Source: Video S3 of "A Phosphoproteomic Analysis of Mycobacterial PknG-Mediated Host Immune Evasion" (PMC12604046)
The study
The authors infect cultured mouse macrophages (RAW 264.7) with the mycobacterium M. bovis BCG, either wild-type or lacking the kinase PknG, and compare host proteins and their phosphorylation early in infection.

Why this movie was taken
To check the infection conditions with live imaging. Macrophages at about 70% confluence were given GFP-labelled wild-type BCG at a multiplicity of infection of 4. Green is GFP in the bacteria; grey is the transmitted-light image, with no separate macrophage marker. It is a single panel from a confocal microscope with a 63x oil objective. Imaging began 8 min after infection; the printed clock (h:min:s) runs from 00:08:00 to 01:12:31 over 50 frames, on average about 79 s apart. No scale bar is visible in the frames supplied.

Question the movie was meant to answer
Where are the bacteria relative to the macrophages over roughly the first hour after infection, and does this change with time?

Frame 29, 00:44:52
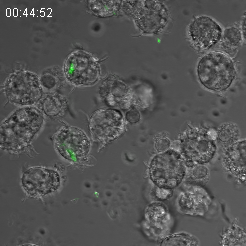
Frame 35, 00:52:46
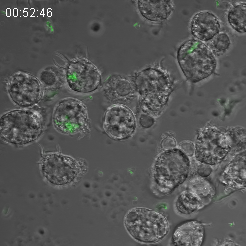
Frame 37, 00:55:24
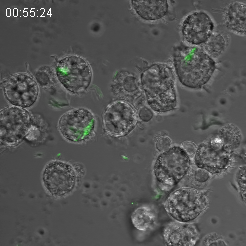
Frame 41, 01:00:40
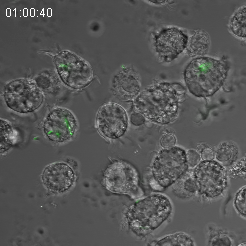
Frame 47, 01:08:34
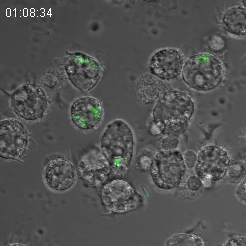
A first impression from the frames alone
The bacterial load appears to turn steadily one way, with its separate pieces keeping their arrangement. Seen: the main GFP-BCG bar does not reorient at random. It runs steeply down to the right at frames 27-29, is flatter at 30-31, almost horizontal at 33-34, rises to the right at 36, is steep along the lower-right side at 37-38, and leans past vertical at 40-41. By eye this is one anticlockwise sweep of roughly half a turn in under 20 min. The smaller strand also travels anticlockwise, from the upper-left margin (31) through the left (33) to the lower-left (41-45) and bottom (47), so the angle between the two pieces is roughly kept. The notes describe tilting, breaking up or inward movement; a shared rotation accounts for most of these changes more simply. Inference: this weakly spread cell, or its cortex and cytoplasm as a unit, may be rotating with its cargo. A torque from asymmetric cortical flow is possible. The scattered pattern at frame 35 and the later wobble could be out-of-plane tilt.

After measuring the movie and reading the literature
Swallowed bacterial bundle turns half a circle
In one infected mouse macrophage, a freshly swallowed rod-like bundle of BCG turned about half a circle in one direction over some 18 minutes and then stopped, but the film cannot show whether the cell turned with it, and none of seven other bundles tracked inside cells turned as far.

The test that would decide the first reader's interpretation, following the nucleus or other host landmarks in depth, cannot be run on this single-plane film. The available substitute, transmitted-light texture, did not support whole-cell turning, but it is weak: it recovers an injected turn reliably only at a shared correlation of about 0.6, and partly at 0.4, above what these frames showed.

The movement of the bacteria is real. In the round macrophage below the upper-left carrier, the bar of GFP-labelled BCG slopes down to the right at frame 28, is nearly flat at 34, rises to the right at 37 and is past vertical by 40. Its axis turns 177 degrees counter-clockwise between frames 27 and 41, 18.4 minutes, with two backward steps larger than 3 degrees. It then stops: frames 41 to 50 give a net of -9 degrees. Background debris stays put where it could be found again.

The idea of one steady rotation with pieces in fixed arrangement is only partly right. Between frames 34 and 40 the axis turns 119 degrees and the bar's position 98, and a second piece shifts the same way, by 63 degrees at frame 40 and 92 at 41. Before frame 34 the axis turns without a steady advance in position, and between 23 and 27 position even moves backwards. The angle between the pieces ranges from 79 to about 160 degrees, and the small piece is separately measurable at only one of frames 35 to 39. The bundle scatters at 35 and bends at 36.

Counts make the event less special. A half-turn was seen in 1 of 8 bundles tracked inside cells in three movies, and in none of five other movies opened. The neighbouring upper-left bundle turned first one way, then about 100 degrees the other; the right-hand one showed no net turn. One bundle in another movie reached 114 degrees, partly because it split into pieces, with its position moving the opposite way. The case was picked after looking.

I favour ordinary reorientation and transport of a large flexible cargo in a rearranging cell (about 60%). Brief turning of the cell interior is a minority reading (about 20%). The driver is untested. The source paper's passages, Figure 1 and supplement use this imaging only to show uptake. Rotation of ingested cargo in macrophages is known, as is cell-scale rotation in isolated epithelial cells. What is left as new is a single example, not a mechanism.

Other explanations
1. Bodily rotation of the cell or its interior with the cargo in frames 34-41 (about 20%). For: axis +119 and bar position +98 deg (34-40), second piece +63 (40) to +92 deg (41). Against: texture correlation at the predicted rotation is no higher than at zero (weak test); no trend in edge roughness; position does not follow the axis in frames 23-34; separation of pieces varies from 79 to about 160 deg; no repeat in 7 other bundles.
2. Mainly out-of-plane tilt of a sheet-like bundle cut by one optical section (about 15%). For: GFP area and intensity change, scattering at frame 35, single plane. Against: bar length stays 25-29 px while its axis turns smoothly from 36 to 40.
3. Different bundles entering and leaving the plane (about 5%). Against: mostly small, same-direction steps and similar length. Not excluded, since the second piece is not followed through 35-39.
4. Stage rotation or field drift: very unlikely. Background spot fixed where it was found again, and other bundles in the same field turn differently.

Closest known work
Nearest, opened: PMC9512794 (passages). Single phagosomes in macrophages tracked in translation and rotation with two-part particles, rotational velocity linked to maturation. Same: ingested cargo turns in macrophages. Differs: about 1 um particles; no multi-piece bundle or whole-interior turn in the passages read.
PMC1524958 (opened, a check, passages): cytoskeletal rearrangement and transport randomly rotate ingested magnetic particles in alveolar macrophages over minutes. Differs: stochastic, population signal, in lung.
PMC12387757 (opened, a check, passages): isolated Caco-2 cells show actomyosin-driven clockwise turning of nucleus and cytoplasm, about 50 deg/h for hours; it cites rotation of nuclei and whole single MDCK cells in 3D culture. Differs: epithelial, spread, persistent, one-handed; here about 10 deg/min and transient.
PMC5719076 (not opened; abstract only): large phagosomes are transported persistently, small ones bidirectionally.
LEFT AS NEW: one example of a large mycobacterial bundle making a one-way half-turn after uptake; no new mechanism.

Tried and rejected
Frame-to-frame transmitted-light registration at lags 1 and 2: scattered best angles, flat mean curve. Repeated about the bar-predicted angle at three spatial scales and lags 1-3: no peak at prediction, and usually no better than zero rotation. Power test by injected rotation: insufficient at the observed correlation. Rough-edge direction as a cortical landmark: too noisy. GFP image registration: mean peak slightly counter-clockwise in 27-40 but broad, so bar axis was used instead. Automatic cell-circle fit failed in several frames and centres were corrected by eye, so positions carry an error of perhaps 10-20 deg (my estimate). Automatic tracks in other movies may join different clumps.

